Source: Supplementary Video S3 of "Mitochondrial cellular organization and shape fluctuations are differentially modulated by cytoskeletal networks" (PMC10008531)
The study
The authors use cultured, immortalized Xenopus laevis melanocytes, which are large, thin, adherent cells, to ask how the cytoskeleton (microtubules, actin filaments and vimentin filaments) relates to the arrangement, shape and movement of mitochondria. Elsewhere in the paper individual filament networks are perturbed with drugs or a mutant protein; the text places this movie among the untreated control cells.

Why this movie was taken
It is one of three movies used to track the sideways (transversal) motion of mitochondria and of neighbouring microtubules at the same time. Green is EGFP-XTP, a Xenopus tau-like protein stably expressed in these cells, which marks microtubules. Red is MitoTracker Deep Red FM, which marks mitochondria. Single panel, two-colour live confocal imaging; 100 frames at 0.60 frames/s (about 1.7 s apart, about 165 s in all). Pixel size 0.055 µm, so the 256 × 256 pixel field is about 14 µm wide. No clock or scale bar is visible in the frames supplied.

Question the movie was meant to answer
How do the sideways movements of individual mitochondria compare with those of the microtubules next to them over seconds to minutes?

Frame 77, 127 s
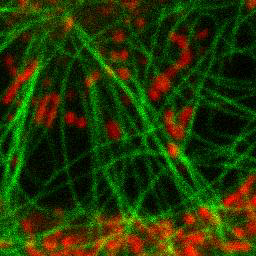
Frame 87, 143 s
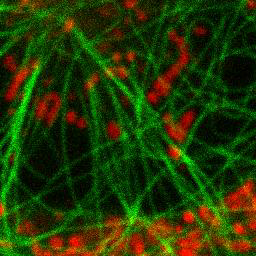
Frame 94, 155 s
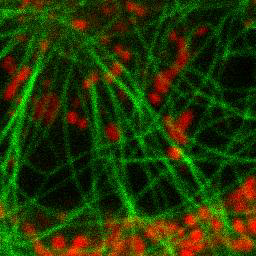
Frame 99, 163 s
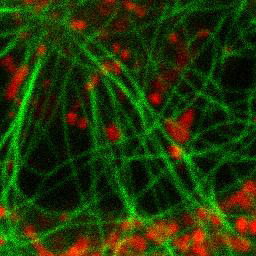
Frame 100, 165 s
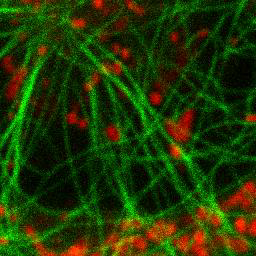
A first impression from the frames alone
Separate mitochondria lose MitoTracker signal in a late cluster, while close neighbours stay bright. Seen: the arched rods fade from 153 s, the kinked mitochondrion's middle falls from 160 to 163 s along more than 3 µm at once, and a compact crowded mitochondrion fades over about 155-163 s. The paired, round and V-shaped mitochondria stay bright. Only one similar loss was noticed in the first 150 s, so three within about 12 s suggests a shared trigger. Established: isolated mitochondria can depolarize abruptly, and light can provoke this. Inference: cumulative light dose or a cell-wide signal (calcium, reactive oxygen) pushes the weakest organelles over a threshold. None recovers by 165 s, but the movie ends within seconds of most losses. MitoTracker Deep Red is only partly potential-dependent, so such fast loss is itself worth explaining.

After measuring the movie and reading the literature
Single mitochondria abruptly lose their dye while filmed
Late in this film three separate mitochondria each lost half or more of their dye within seconds while most others stayed bright, a behaviour seen in other films of the study and best explained, though not proved, by imaging light acting on the dye.

The cause of these losses is untested: the films contain no light-dose series, no potential-independent marker and no z-stack. What follows separates what is seen from what I infer.

MitoTracker enters mitochondria because their inner membrane is charged; if that charge collapses, dye can leave (established). The first reader saw several organelles darken near the end of the film. That is correct. Of 18 objects in the open field, 14 keep 0.80-1.16 of their signal, and two clearly lose it; one small and one edge object are unresolved. The arched rods fall to 14% in seven frames, and the kinked mitochondrion's middle to 43% in three. A third, in the crowded edge, fades between them and is less cleanly measured; a fourth faded at about 105 s.

Bleaching cannot explain losses confined to these organelles. Defocus is unlikely: green is unchanged, and two end dots stay bright beside the fading kink. It cannot be formally excluded.

Other films show the same kind of event. In control movie S1 all six tracked organelles or clumps step down at different times, and red haze between mitochondria nearly doubles, then declines. In S2 one rod flashes along its whole length for a frame, then dims, beside a mitochondrion that stays bright. S4 has one case and S5 a possible one. None was found among S8's ten largest drops, which were movement.

I infer that imaging light acting on the dye depolarizes single mitochondria, which then release dye. The closest paper opened, PMC8161535, describes brightening, loss, swelling and haze under light with MitoTracker Red and phototoxicity of Deep Red. Several measurements do not help: none of the four S3 events clearly brightens first, cytosolic red in S3 barely rises, swelling is within earlier variation, and onset times differ widely between films.

A shared trigger is weakly supported: three events in five frames, P=0.027, calculated after seeing them. Independent failures suffice.

The authors report only lateral motion. Their Supplementary Fig. S7 nevertheless shows an S1 kymograph that brightens and abruptly dims, without comment. Fig. S8d crosses the arch, but its red ends because a leg retracts, well before the dye loss.

So this is a new case of a known kind, useful as a caution: some mitochondria in four of six films examined, mainly 'untreated' ones, were probably damaged while being tracked. A matrix protein, a gentler dye and several light doses would test it.

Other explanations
(a) Leaving the focal plane: about 8%. For: one plane, blurred ghosts, and S5 does have a focus jump at f147. Against: spared end dots, unchanged green, in-place fading; the S2 one-frame brightening and S1 cytosolic rise are not expected. Not excluded without z-stacks.
(b) Plain photobleaching: about 2%. Against: 14 of 18 objects under the same scan keep at least 0.80.
(c) Spontaneous depolarization, or a calcium or redox signal independent of light: about 13%. For: late cluster, P=0.027 post hoc; different onset times between films. Against: most objects unaffected; no propagation could be tested with three sites.
(d) Dye carried off by movement, fusion or fission: about 2%. Against for the arch and kink (ghost stays in place); it remains possible for the compact crowded one and the edge object.

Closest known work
Nearest: PMC8161535 (opened, passages). Illuminated MitoTracker Red mitochondria brighten (attributed to release of aggregated dye on depolarization), lose dye, swell, and the background rises; MitoTracker Deep Red is phototoxic in HeLa cells and cardiomyocytes. Same: order of events, light plus dye. Left as new: only the cell type (Xenopus melanocyte), Deep Red at ordinary confocal speed, and organelle-by-organelle timing.
PMC4244163 (opened, passages): photo-induced reversible potential flickering with TMRM in myotubes; names defocus as a rival. Differs: reversible.
PMC6009383 (opened, abstract only available): laser on CMXRos mitochondria makes non-irradiated ones lose potential. Differs: deliberate partial irradiation.
PMC11853634 (opened, passages): laser- and dye-dependent mitochondrial shape artefact in fibroblasts.
PMC9146742 (not opened, abstract): model of photon-stress pore openings.

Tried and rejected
The automatic drop search finds the arch as its top hit in S3, but most hits elsewhere are moving mitochondria (S4 f7-15; all of S8's), edge traffic or the S5 focus jump. S4's field-wide red jump at f150 (10.8→17.6 in one frame) is acquisition or display. Uptake of released dye by neighbours: only the round one rises (57.5→61.8), not claimed. Swelling: not established. My first pass missed S2's event and S7's kymograph; both were added after rechecking.

